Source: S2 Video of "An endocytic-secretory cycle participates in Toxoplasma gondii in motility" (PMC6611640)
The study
The authors use live and fixed imaging of extracellular T. gondii tachyzoites, with inhibitors and mutant strains, to ask how surface membrane flow, secretion and uptake of material relate to gliding, the parasite's way of moving on a surface.

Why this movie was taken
It belongs to the live bead assay. Freshly harvested parasites are placed on a poly-L-lysine-coated dish, given 40-nm fluorescent latex beads on ice so that beads can bind to the surface, put into bead-free buffer, and filmed as they are warmed to 37 °C. The strain is not stated for this file; it is probably untreated wild-type (RH). There is one greyscale panel, in which the bright signal should be bead fluorescence (the channel is not labelled). The methods give a 60× objective and 1 frame per second; the printed clock runs from 00:00 to 01:12, read as minutes:seconds. Scale bar 5 µm.

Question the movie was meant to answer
Does the distribution of beads on each parasite change over time, does the parasite change position, and is there any relation between the two?

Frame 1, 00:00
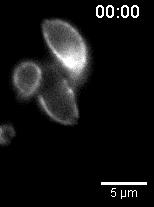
These are extracellular *Toxoplasma* tachyzoites, crescent-shaped cells with a strongly built polarity. The apical end releases adhesins from micronemes, and beneath the plasma membrane lies the inner membrane complex. In the standard model, myosin A anchored there drives actin filaments rearward, and the adhesins coupled to them pull the parasite forward over the substrate. The beads test a related idea: that the surface itself, membrane and bound material, flows rearward. If it does, beads bound all over the cell should gather at the posterior end, and the movie asks whether that happens with or without gliding.

At clock zero the parasites still carry beads around much of their surface. Single 40-nm beads cannot be resolved, so the coat reads as a continuous rim. The small round parasite, perhaps seen nearly end-on, has a fairly even coat. The lower parasite is coated along both flanks, with a local patch and a faint end facing its neighbours. The upper parasite is already asymmetric, with a dense accumulation at one end, probably the posterior, so transport may have begun during warming; uneven loading or tilt could also explain it. The dim interior glow is probably out-of-focus surface signal and does not show uptake. One frame cannot show movement.

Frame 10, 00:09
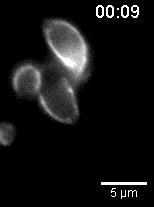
The small round parasite is the first to change its bead pattern, and it does so as rearward surface flow would predict. Its coat stays closed until about 00:06, then opens at the tapered end over the next 2-3 seconds, leaving a horseshoe around the rest of the cell. Signal at the tapered end falls by about a third while the middle of the cell gains, and the cell's total hardly changes, so beads seem to be moving along the surface rather than dropping off. If that end is apical, its coat is starting to clear rearward. In the paper's companion wild-type recording, a parasite lying still likewise loses the coat from one half of its body within seconds. A slight tilt could still contribute, because the outline shifts by a few tenths of a micrometre at the same time.

The upper parasite keeps its dense accumulation at the same end, and the lower parasite keeps its patch and faint end.

No parasite glides. In other work, extracellular tachyzoites averaged about 1 µm per second (PMC4636360) and can reach 3 µm per second (PMC9839348), so nine seconds would have shown it. The bead redistribution here is therefore occurring without appreciable forward travel.

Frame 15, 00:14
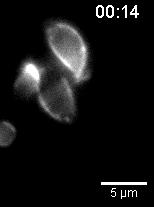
The small round parasite is capping its beads. From 00:09 to 00:12 the cleared zone widens from the tapered end, the horseshoe shrinks to an arc over the opposite end, and the cell's total signal stays nearly constant, which is what rearward surface flow should do. A dense bead cap then lights up at that opposite end, presumably the posterior, between 00:13 and 00:14. The speed alone is no objection: in the paper's companion wild-type recording an even coat on a stationary parasite becomes a compact cap in about four to six seconds. Here, however, total signal also rises as the cap appears and the outline distorts, so the cell is probably tilting at the same time and bringing out-of-plane beads into focus.

The upper parasite's dense patch flattens into a band along one flank while that end narrows to a point, with a faint lobe beside it. The signal at that end falls by only about 5 percent, so its beads are probably being spread or rolled out of focus, not lost. The lower parasite's flank patch dims slightly and small spots show at its far end, without a traceable path between them.

The cells flex and shift by less than a micrometre, but none glides.

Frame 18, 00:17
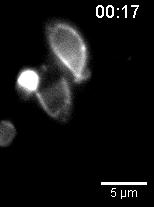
The small round parasite completes a compact posterior bead cap. Over three seconds its patch grows into a nearly round, saturated disc about 2 µm across, while the rest of the body shrinks to a thin haze, the pattern expected once beads have been swept off most of the surface. The cell's in-plane signal keeps rising, by at least 10 percent more in this interval, so the rim in focus cannot be the only source; beads from the upper and lower faces of the cell have probably joined the cap, or a tilt is turning the cap into the focal plane. In other work, tachyzoites sit upright on the posterior end when they twirl (PMC3906025), which would fit a tilt, but no spin is visible.

As it fills, the cap shifts by about 1 µm toward the end that cleared first. That is the direction an apical-first advance would take, although a cell tipping in place would look the same.

The lower parasite changes pose: between 00:16 and 00:17 its far end blurs and its sharp outline shortens. The spots there fade with it, so they are weak evidence for transport. The upper parasite keeps its flank band.

No clear gliding is visible.

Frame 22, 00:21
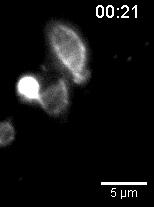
The small round parasite's bead cap creeps on toward the end that cleared first, about 0.8 µm in four seconds, across the dim haze of its own body. At roughly 0.2 µm per second this is far slower than typical gliding. Its course is the one a posterior cap would take behind a parasite inching apical end first, but a cell still tipping upright would also slide the cap over its own haze, and the bead-poor body is too dark to tell. The cap also draws out a corner where it meets the lower parasite's flank, perhaps through contact or simple overlap. It is saturated, so any further bead gathering cannot be read.

The upper parasite shows no resolvable rearward transport: from 00:17 to 00:20 its flank band and the bright spot on the opposite flank hold their places. The rims of the upper and lower parasites then blur together at 00:21 as specks appear in the background, which points to a focus shift, probably toward the dish, rather than bead movement. The cap stays compact through it, which would suit a posterior end resting near the substrate, though saturation makes that weak evidence.

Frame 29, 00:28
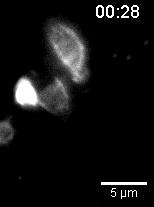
The small round parasite's cap is still creeping the same way, and it no longer looks like a simple end-on view. Over seven seconds the rounded cap stretches slightly into a blunt wedge, close to 3 µm long, with a nearly flat edge on its advancing side by 00:24. This weakens the idea that the cell is just tipping upright; it may instead be rolling or leaning to show more of the cap obliquely, or advancing slowly with the cap drawn out behind it. The saturated signal cannot separate these from more beads gathering or from defocus.

The cap moves about 0.8 µm relative to specks that probably mark the dish, roughly 0.1 µm per second and slower than before. A faint spot beside it drifts over 1 µm the same way, perhaps loosely tethered bead material.

The upper and lower parasites hold their places. Their rims soften at about 00:24 as the specks sharpen, indicating a focus shift, so they offer no evidence of rearward flow here.

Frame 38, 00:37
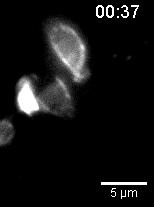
The bead cap keeps inching in the same direction while dimmer material appears behind it. Over nine seconds the cap's leading edge advances about 1 µm, again near 0.1 µm per second, and its flat front becomes a blunt point by about 00:32. The far edge of the signal stays put, and from 00:30 a dimmer, unsaturated surface is uncovered there. Two readings fit: the cell may be rolling or pivoting in place, shifting its cap relative to the rest of its body, or the cap may be drawing slowly away from bead-coated material that stays on the dish. Beads packing into a smaller patch could look similar, but the background specks fade while the upper parasite's rims sharpen, so refocusing may account for some of the change.

The upper parasite keeps its flank band and opposite bright spot in place, which argues against rapid clearing of its coat. The lower parasite's far end spreads slightly and blurs, probably another small posture change. A parasite at the field edge keeps a thin, nearly even coat without a cap, so the four cells clearly differ in bead distribution.

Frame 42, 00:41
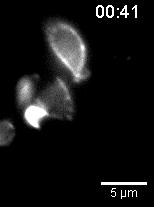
The bead-capped parasite now shows its first rapid displacement. Its cap barely shifts until about 00:39, then its leading edge advances roughly 0.6-0.7 µm per second for two seconds, several times faster than before and approaching the roughly 1 µm per second average reported for extracellular tachyzoites (PMC4636360).

The cap also becomes a crescent whose hollow faces forward. That shape would fit beads cupping the posterior of a parasite whose body ahead is nearly bead-free and therefore invisible, with beads already gathered before this burst. In the paper's companion recording of a gliding parasite, the bead mass is indeed carried at the posterior while the body ahead gives no bead signal. A cell flipping over could also swing the cap this way, so forward gliding is not yet established.

The dim oval behind the cap stays put and almost separates from it. The same spot held only faint signal at 00:10-00:15, before the cap slid over it, so the oval is probably bead-coated material left by the capped parasite; a second parasite hidden below the earlier focal plane is still possible.

The upper parasite keeps its flank band and the lower one largely holds its place, so a stage shift cannot explain the cap's movement.

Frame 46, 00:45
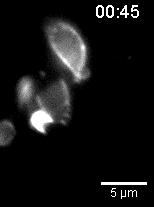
The bead-capped parasite keeps moving, but slowly. Its crescent travels about 0.8 µm in four seconds, roughly 0.2 µm per second, in the direction its hollow faces and with little change of shape. The faster burst before 00:41 was therefore not sustained. A preserved shape fits a posterior bead cap carried behind a bead-poor, unseen body better than a cell flipping over, though a slow pivot is still possible. The cap remains saturated, so continued bead gathering cannot be read.

The dim oval stays put as the gap to the cap widens. It is therefore not the capped cell's moving body; material left behind remains the likelier reading, with a separate parasite as the alternative.

The lower parasite changes posture alongside: its flank rims tilt, its outline narrows, and its far corner swings about 0.7 µm toward the cap. The moving neighbour may be pushing or dragging it, or it may be rolling on its own. The upper parasite keeps both position and bead pattern, showing no rearward clearing.

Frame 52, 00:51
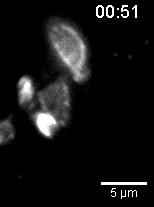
The bead-capped parasite keeps creeping in the direction its hollow faces, about 0.6 µm in six seconds. At roughly 0.1 µm per second this is well below typical gliding, so it may be a slow start, a partly stuck cell or a pivot. The cap keeps its crescent shape, consistent with already gathered beads being carried along. The lower parasite's corner barely moves as the cap closes on it, giving no further support for my suggestion of pushing or dragging.

At 00:51 focus drops toward the dish: specks appear while the upper parasite's rims, stable until then, soften. Dimmer signal now partly fills the cap's hollow, as expected if beads also coat its underside, forming a cup around the parasite's posterior. The stationary oval sharpens into a compact, rimmed body with a dense patch, so it lies near the substrate. Faint material between it and the cap leaves deposited membrane or beads possible, besides a second parasite. The oval's abrupt brightening is not evidence of new bead accumulation.

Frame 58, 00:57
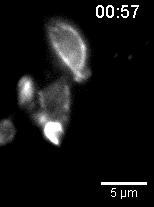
The bead-capped parasite is picking up speed and leaves bead-coated material behind it. Its cap advances about 0.7 µm in the first four seconds and nearly as far again by 00:57, rising from under 0.2 to about 0.3 µm per second. That is still slow: parasites lacking myosin A average about 0.3 µm per second (PMC5242020). The crescent keeps its hollow facing roughly forward, as expected of beads cupping the posterior of a bead-poor body.

A dim patch about 0.7 µm across separates from the cap's trailing edge at 00:56-00:57, where the cap itself lay shortly before. That spot was empty until the cap reached it, even when focus lay near the dish, and the patch is more than twice as bright as the lower parasite's coat, so that coat is an unlikely source. It lines up with the faint material leading back to the stationary oval. In other work, gliding tachyzoites leave trails containing the surface protein SAG1 (PMC3906025), and the companion recording of a gliding parasite shows a whole bead cap being left on the dish, so this is probably a small deposit, or a stretched tether still joined to the cap.

The upper parasite holds its place and bead pattern; its sharper rims and the fading specks indicate refocusing, not transport.

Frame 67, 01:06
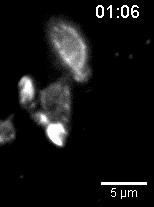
The bead-capped parasite slows almost to a halt, so the speeding-up I noted at 00:57 was brief. Its cap advances only about 0.4 µm in nine seconds, mostly before 01:03, or roughly 0.05 µm per second. Such stop-and-go creep could reflect weak or intermittent motor engagement, or a posterior still stuck to the poly-L-lysine or tethered by material behind it.

The patch behind the cap stays put as the cap edges away. At 01:04 focus drops toward the dish again: specks appear and the upper parasite's rims soften, while the patch sharpens into a short streak reaching the cap's trailing corner. It therefore lies near the substrate, which favours bead-coated material left on the dish, still touching or linked to the cap, over the lower parasite's coat. With fainter material, it lines up back toward the stationary oval, suggesting a trail, although the oval could still be a parasite.

The brightening and partly refilled hollow follow the refocus, so they do not show new bead gathering. The upper and lower parasites hold their places.

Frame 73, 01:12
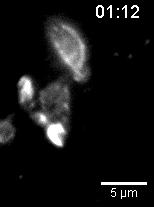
The bead-capped parasite has stalled: over these six seconds its cap moves no more than about 0.1 µm relative to the specks on the dish. The hollow facing its presumed body sharpens for a second or two around 01:08, then partly refills, while the specks stay visible. A slight rocking of the posterior bead cup would explain this, and a reversible change gives no evidence of further bead clearing. The material behind it also stays put, as a deposit on the dish would, though a tether holding the cell back remains possible.

Across the movie, the small parasite's coat cleared from one end at 00:07-00:12 and a dense cap stood at the opposite end by 00:14-00:17, before the fast step at 00:39 and the roughly 4 µm of travel that followed. This supports rearward bead flow that does not require prior gliding, as in bead assays where capping persisted with actin removed or disrupted (PMC5242020). Tilt probably helped the cap come into view, and slow creep of the cap began as soon as it formed. The upper and lower parasites neither glided nor formed such a cap, so the link rests on one cell.

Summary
Tachyzoites glide when myosin A under the plasma membrane drives actin rearward; adhesins coupled to that actin pull on the substrate. If the surface itself also flows back, bound beads should collect at the posterior. At 00:00 beads rim the parasites, and the upper one already has a dense end. The small round parasite's coat clears progressively from its tapered end between 00:07 and 00:12 with little change in total signal, and a dense cap appears at the opposite end at 00:14-00:17. This is capping as rearward flow predicts, and as fast as in the paper's companion wild-type recording (about four to six seconds); a rise in signal as the cap appears suggests that tilting also brought beads into focus. The cap creeps about 2 µm by 00:37 toward the end that cleared first, by slow advance or pivoting. From about 00:39 it moves another 4-5 µm, briefly at 0.6-0.7 µm per second, then in slow stop-and-go steps until it stalls by 01:12. Its forward-facing hollow suggests beads cupping the posterior of an unseen, bead-poor body. An oval and a patch stay behind. The upper parasite's dense end flattens into a flank band and a lobe by 00:17, then holds its pattern; neither it nor the lower parasite glides.

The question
The movie answers this partly. Bead distribution changes: one parasite goes from a closed rim (00:00) through a horseshoe (00:09) to a dense cap (00:17), while the upper one's accumulation spreads instead. Posture and focus changes contribute to both, and saturation hides any later gathering in the cap. Position changes too, because the capped signal travels clearly between 00:37, 00:51 and 01:12 while the upper parasite stays put; slow pivoting is not excluded for all of it. Clearing and capping precede the main displacement, so gathering probably does not need prior gliding, and the cap's course toward the first-cleared end fits an apical-first advance with beads trailing. This rests on one cell whose body and apical end are never identified, so it cannot establish cause.

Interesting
1. The moving parasite probably leaves bead-coated material where it pauses. The patch (01:12) lies on a spot that was empty before the cap crossed it, and the oval (00:51) lies where the cap sat at 00:17-00:37 and where only faint signal was seen at 00:10-00:15. This could be shed membrane or adhesin-bound beads; the companion recording of a gliding parasite shows a whole bead cap left behind. Confidence is fairly high for the patch being left by the cap, as a deposit or tether, and moderate for the oval, which may still be a parasite. Test with a surface-antigen label, a nuclear marker and fixation for electron microscopy.

2. The capped parasite creeps and stalls, perhaps because its posterior stays stuck or tethered to the dish. Confidence is low. Test by imaging the body in transmitted light on less adhesive coatings, or by cutting the streak with a laser.

3. The upper parasite keeps a faint lobe at its narrowed end from 00:14-00:17 onward, after its dense signal flattens. The signal at that end falls only about 5 percent as this happens, so beads are probably rearranged or rolled out of focus, not lost. The lobe could be a membrane bleb, released bead material or a neighbouring cell. Confidence is low. Test with fast three-dimensional imaging using membrane and apical markers.

